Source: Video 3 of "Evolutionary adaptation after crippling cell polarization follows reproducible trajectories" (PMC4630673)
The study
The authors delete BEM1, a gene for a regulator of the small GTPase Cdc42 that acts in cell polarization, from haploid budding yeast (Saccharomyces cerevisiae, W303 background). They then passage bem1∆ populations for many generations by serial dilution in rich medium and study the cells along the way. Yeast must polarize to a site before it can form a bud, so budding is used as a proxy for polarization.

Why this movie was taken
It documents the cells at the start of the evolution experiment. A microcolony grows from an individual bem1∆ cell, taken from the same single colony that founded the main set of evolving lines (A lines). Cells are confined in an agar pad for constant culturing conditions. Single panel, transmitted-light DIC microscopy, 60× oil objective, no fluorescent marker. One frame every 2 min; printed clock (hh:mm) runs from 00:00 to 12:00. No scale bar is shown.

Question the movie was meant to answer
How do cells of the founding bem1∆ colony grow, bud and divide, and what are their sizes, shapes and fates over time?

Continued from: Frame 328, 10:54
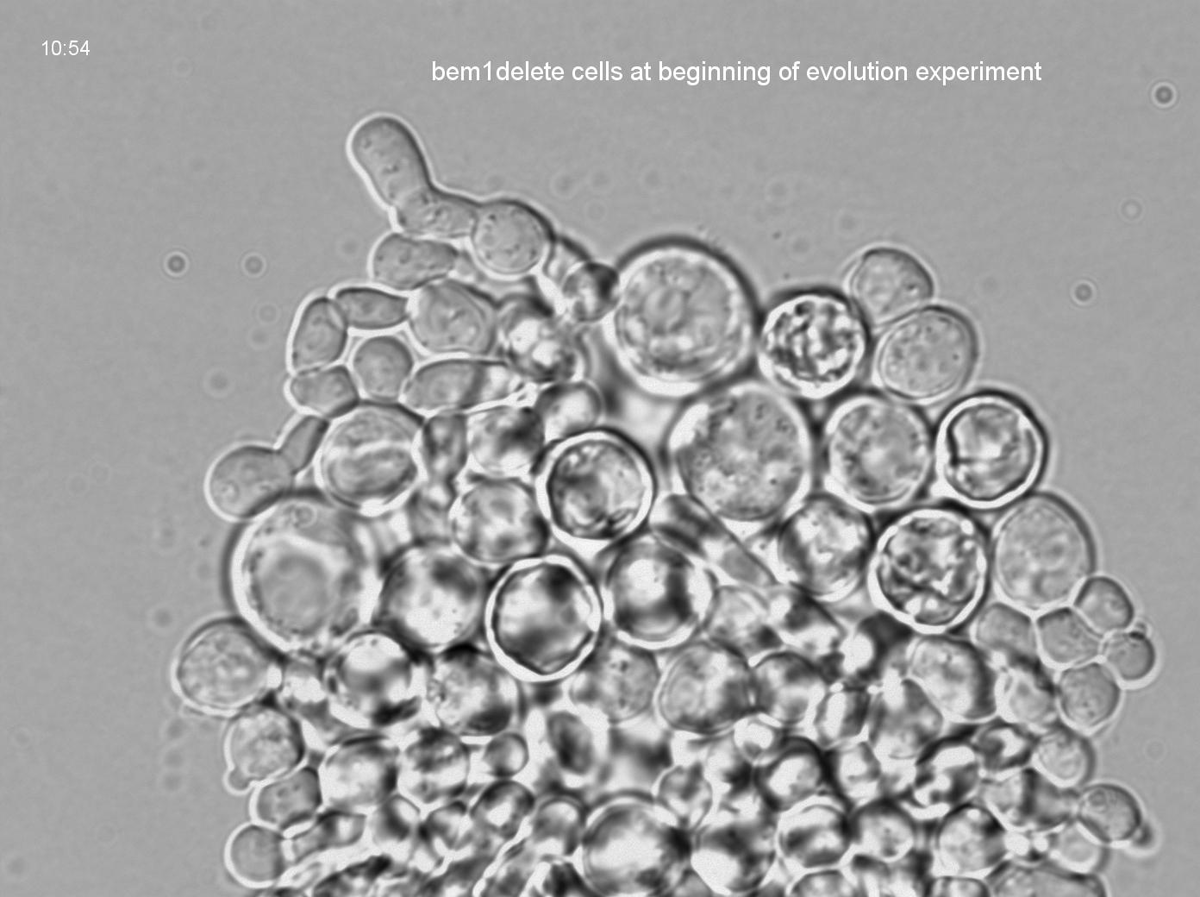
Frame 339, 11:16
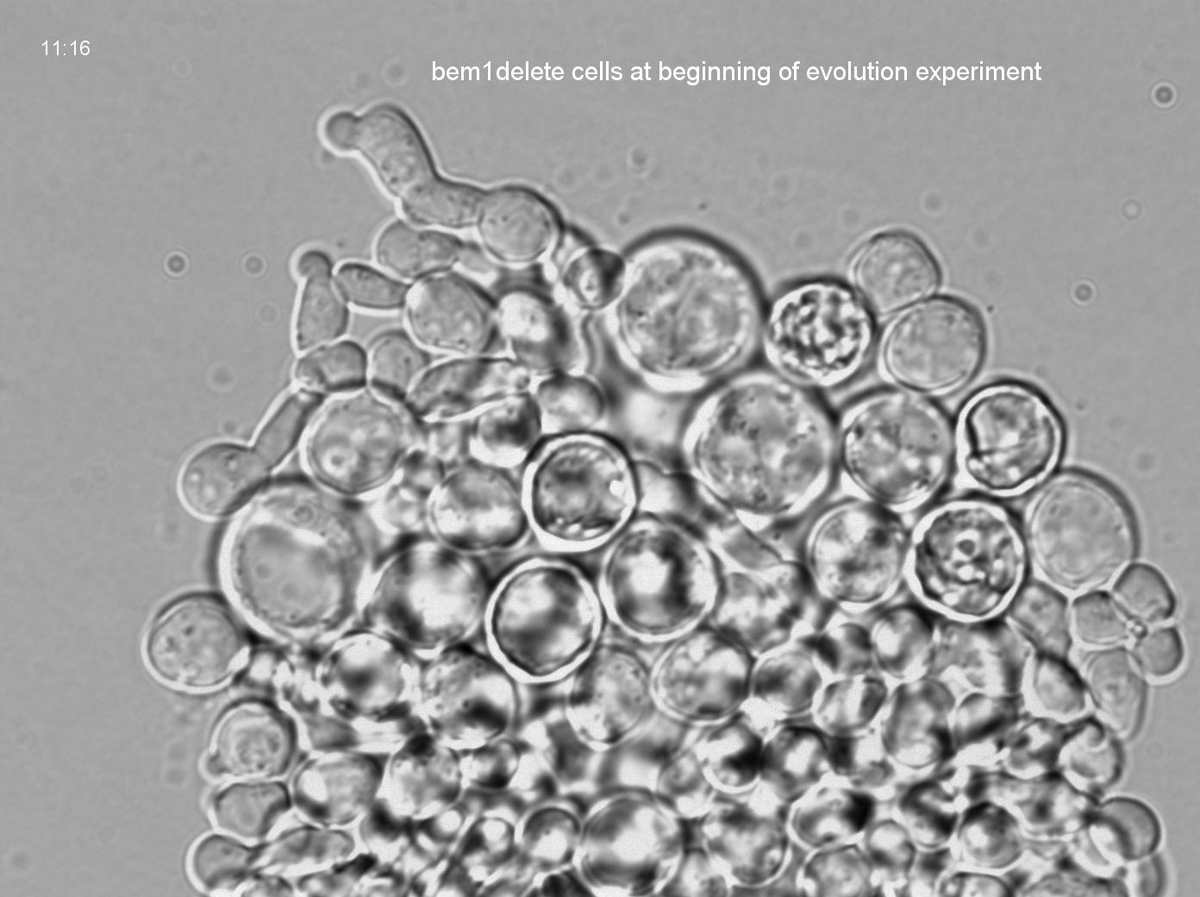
The margin cells keep establishing new polarity sites. The tube's rod-shaped end cell had stopped lengthening by about 10:28. It now points to one side of its free end by 11:12 and carries a round bud there by 11:16. The quiet interval probably covered division and the next G1, so its tip growth had ended rather than paused. A narrow cell at the upper left edge also sharpens at its outer end by about 11:04 and bears a small bud by 11:16. Both sites again lie near a pole, consistent with landmark guidance.

The enlarged cells show two states. In the full giants, dark specks change position between frames, so their contents are still fluid, and they widen only slightly with no clear bud. The shrunken outermost right-flank cell keeps the same internal line throughout, supporting death. The clumped right-flank giant's contents still rearrange, perhaps passively, but it does not recover. No new collapse is evident, and the living cells continue to push the flanks outward.

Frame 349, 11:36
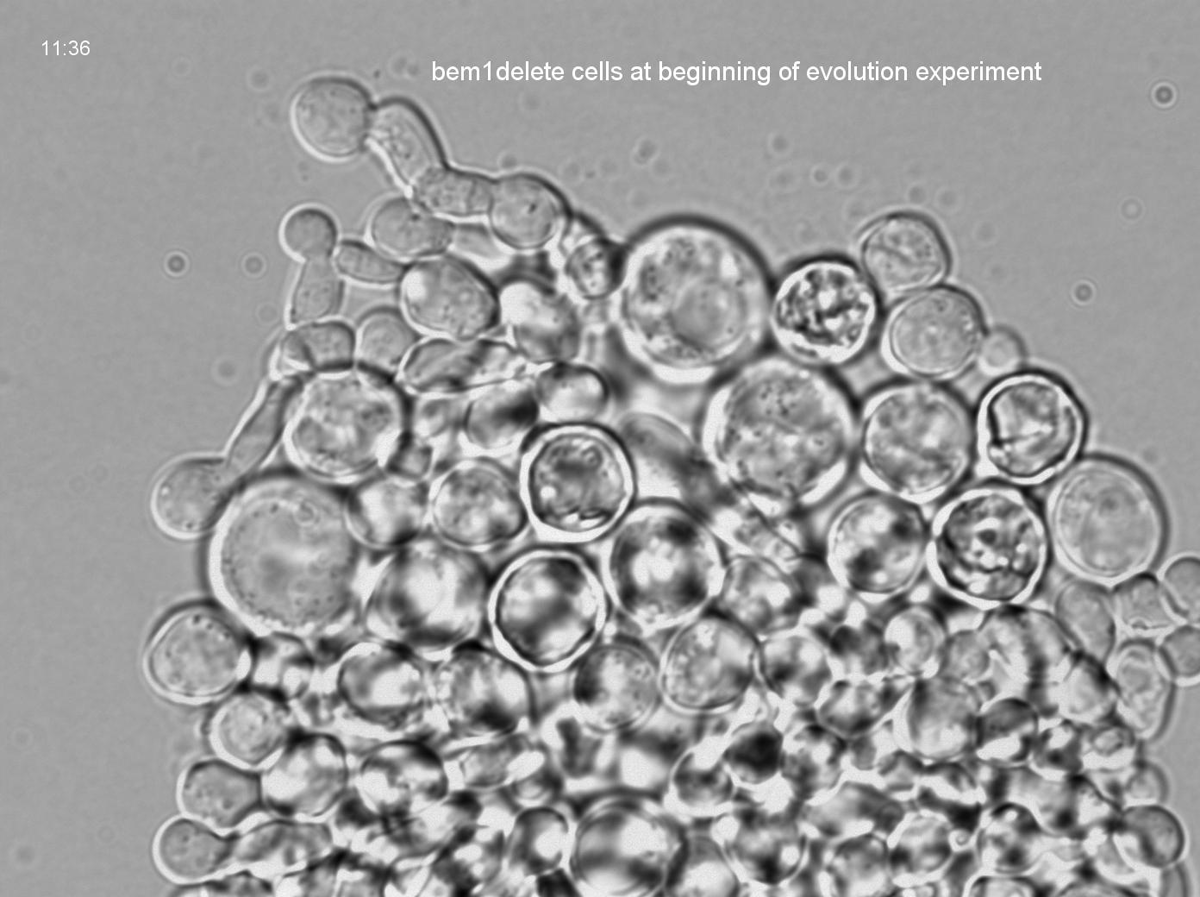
The margin cells now channel growth into buds that fill out almost evenly. The tube's newest bud roughly doubles in diameter from 11:16 to 11:36, a many-fold volume gain, while its elongated mother does not enlarge. That mother had itself grown as a rod, so bud shape varies between successive cycles in one lineage. Probably this bud switched early from tip growth to growth all over its surface. The narrow upper-left cell's bud also rounds and enlarges.

One of the two full round cells at the upper right edge carries a new small bud by 11:36, faintly discernible from about 11:28, showing that a moderately swollen cell can still polarize. The giants remain full, with moving specks, but show no clear buds.

No new collapse is evident. The clumped and shrunken cells do not recover, supporting death, while living cells keep spreading the flanks. A blurred oval body beside the shrunken upper central giant becomes clearer, probably a hidden cell moving into the gap.

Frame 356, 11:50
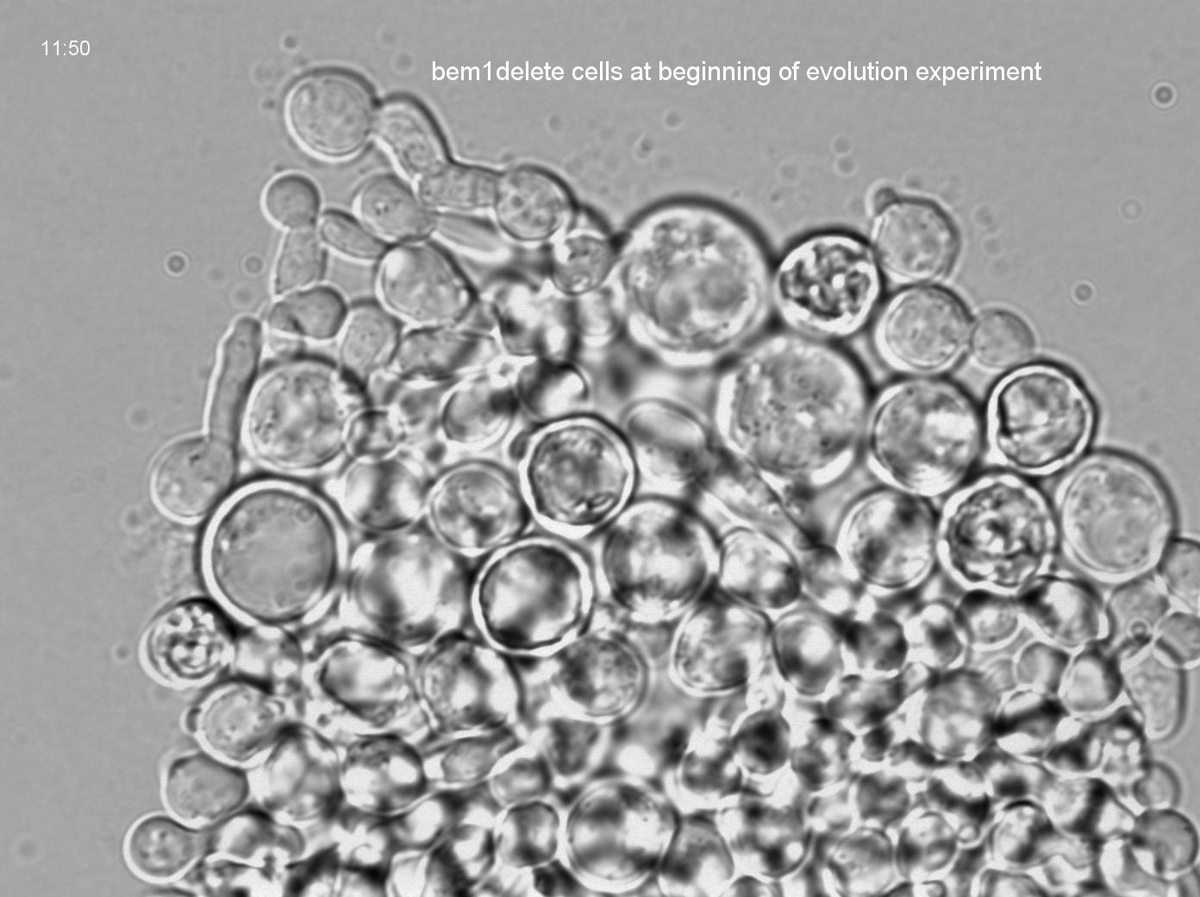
Failure now reaches the largest swollen cell on the left flank, together with a smaller neighbour. Both are full at 11:46. By 11:48 the giant has lost about a tenth of its width, gained a thick-looking rim and lost most of its dark specks, while the cell below has shrunk around coarse clumps. Fine specks also appear in the medium beside that flank in the same step, so loss within two minutes probably reflects a membrane or wall breach with escaping contents and lost turgor, although the specks cannot be assigned to one cell. The simultaneity could reflect shared cytoplasm between mother and bud, or mechanical stress passed by contact; coincidence remains possible. The giants at the upper edge stay full.

Polarity continues at the upper right edge: the smaller bud there enlarges strongly, and the adjoining full round cell gains its own small bud by 11:50. The tube's newest bud grows only slightly now, so its expansion is slowing.

At the left margin, the narrow elongated cell swings its far end free between 11:40 and 11:44, remaining against its round partner. That end was therefore probably only wedged against other cells, and shifting neighbours released it.

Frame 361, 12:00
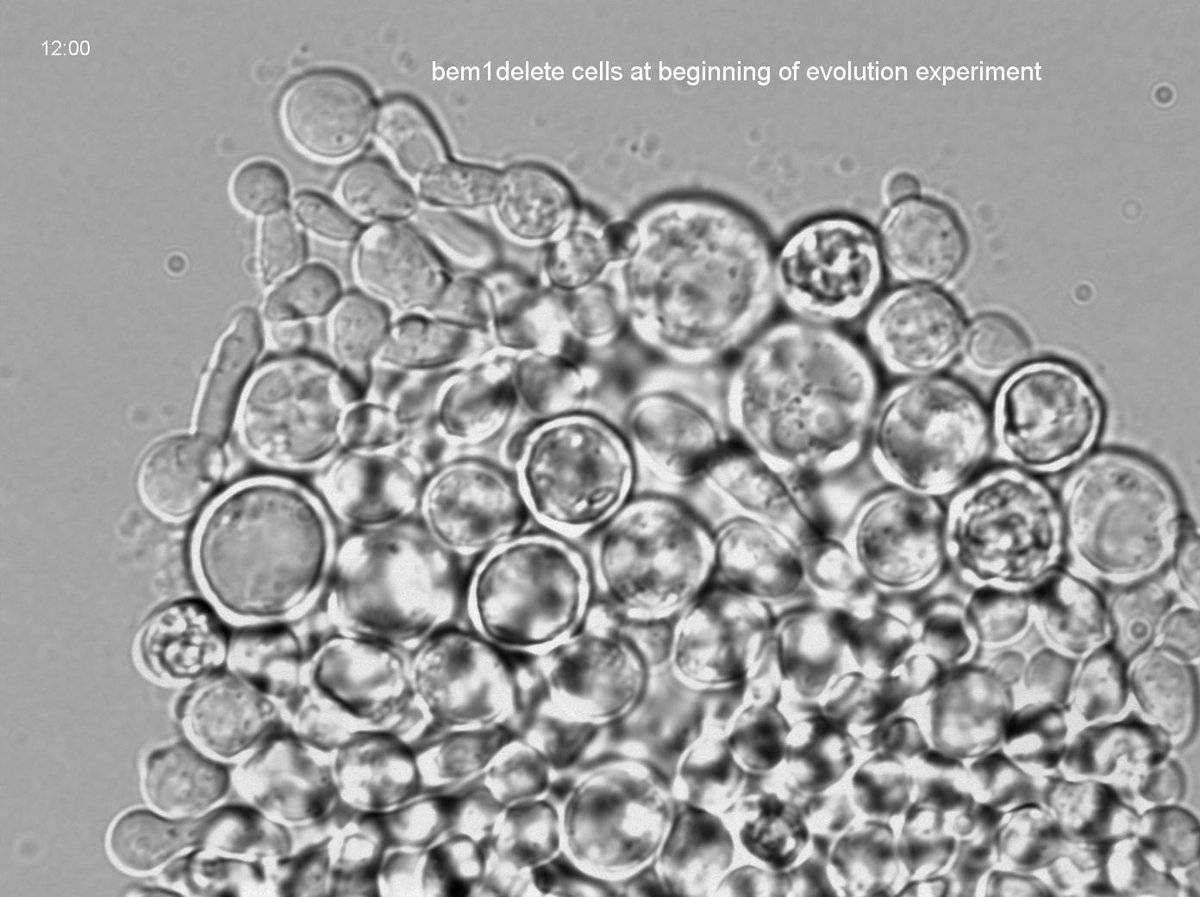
By its last ten minutes the founder colony still combines budding with cell loss. At the upper right edge, the round cell with the newest bud keeps growth at that site: a nub at 11:50 becomes a small round bud with a clear neck by 12:00, while its mother barely changes. Deep in the lower interior, a small cell turns into a clumped, high-contrast body by 11:54 and does not recover, so it probably died; failure is thus not limited to giants.

The left-flank giant keeps its thick rim and smooth interior without regaining size, and its smaller neighbour stays clumped, supporting death in both. The two upper giants remain full, with shifting contents and no clear bud. Around 11:56 the small upper-left cells slip outward together, as expected when growth pressure is released.

Over 12 hours, bem1∆ cells of one founding lineage budded repeatedly, swelled with delayed polarity, or collapsed. Without Bem1, polarization is therefore possible but unreliable, probably leaving room for selection.

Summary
A yeast cell buds by gathering active Cdc42 at one cortical site and directing secretion and wall growth there. Without the scaffold Bem1, these cells still do so, but with variable timing and bud shape. Six cell bodies at 00:00 each carry a bud by 01:30, and several rebud by 03:00. From 04:30 to 06:00 the lineage diverges: some cells widen all round with no visible bud, as expected if wall growth spreads while polarity is delayed, while others make narrow or elongated buds, often near a pole. Some swollen cells probably recover and bud (06:18 to 09:06). The swollen starting mother, which had budded twice, collapses within two minutes at 04:22. More interior cells collapse at 08:20, 09:20 and 09:30, and several enlarged cells lose volume or clump inside between 10:12 and 11:48. Margin cells keep budding to 12:00. Landmark guidance through Rsr1, which in other work recruits Cdc24 next to the previous bud neck [PMC5536948], probably helps choose sites, but the movie cannot show this.

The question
The movie answers it partly. Founder-lineage cells bud repeatedly (01:30, 03:00; margin at 09:30 and 12:00), but range from small ovals and narrow rods to giants several times wider than the narrow cells (07:30, 10:54). Fates include continued budding, prolonged swelling, recovery (probable at 06:18; clearest at 08:44) and probable death (04:22, 08:20, 09:20, 10:12 to 10:52, 11:48). Large cells are not alone in failing, and the two upper giants remain full at 12:00. Rates cannot be read reliably: cells overlap, buds can hide, the lower colony leaves view, and no marker reports viability, cytokinesis or Cdc42. One microcolony without a wild-type comparison cannot assign every defect to Bem1 loss.

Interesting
1. Cells appear to fail in two ways, usually within one or two two-minute frames. Some collapse to small, crumpled or angular bodies (04:22, 08:20, 09:20); others shrink modestly but stay round, with thick-looking rims or clumped contents (10:12, 10:20, 10:52, 11:48). Specks appear in the medium with examples of both (04:22, 11:48), so both may begin with a breach of the cell surface. Confidence is moderate. Propidium iodide, a wall stain and sorbitol support would test this.

2. Bud shape changes between cycles in one chain: the tube's round end cell buds an elongated cell, that cell's bud becomes a rod, and the rod's bud is round (07:30 to 12:00). The timing of the switch from tip to all-round growth may vary without Bem1. The shapes are clear; the cause is uncertain. Imaging a Cdc42-GTP reporter with septins would test it.

3. The left-flank giant and its smaller neighbour fail within the same two minutes (11:48), and the central giant shrinks in the same step that the colony margin slips outward (10:12). Cells may share cytoplasm, or contact and shifting may transmit stress; confidence is low, since coincidence is possible. Septin imaging and photobleaching of cytoplasmic GFP across such pairs would test for connection.

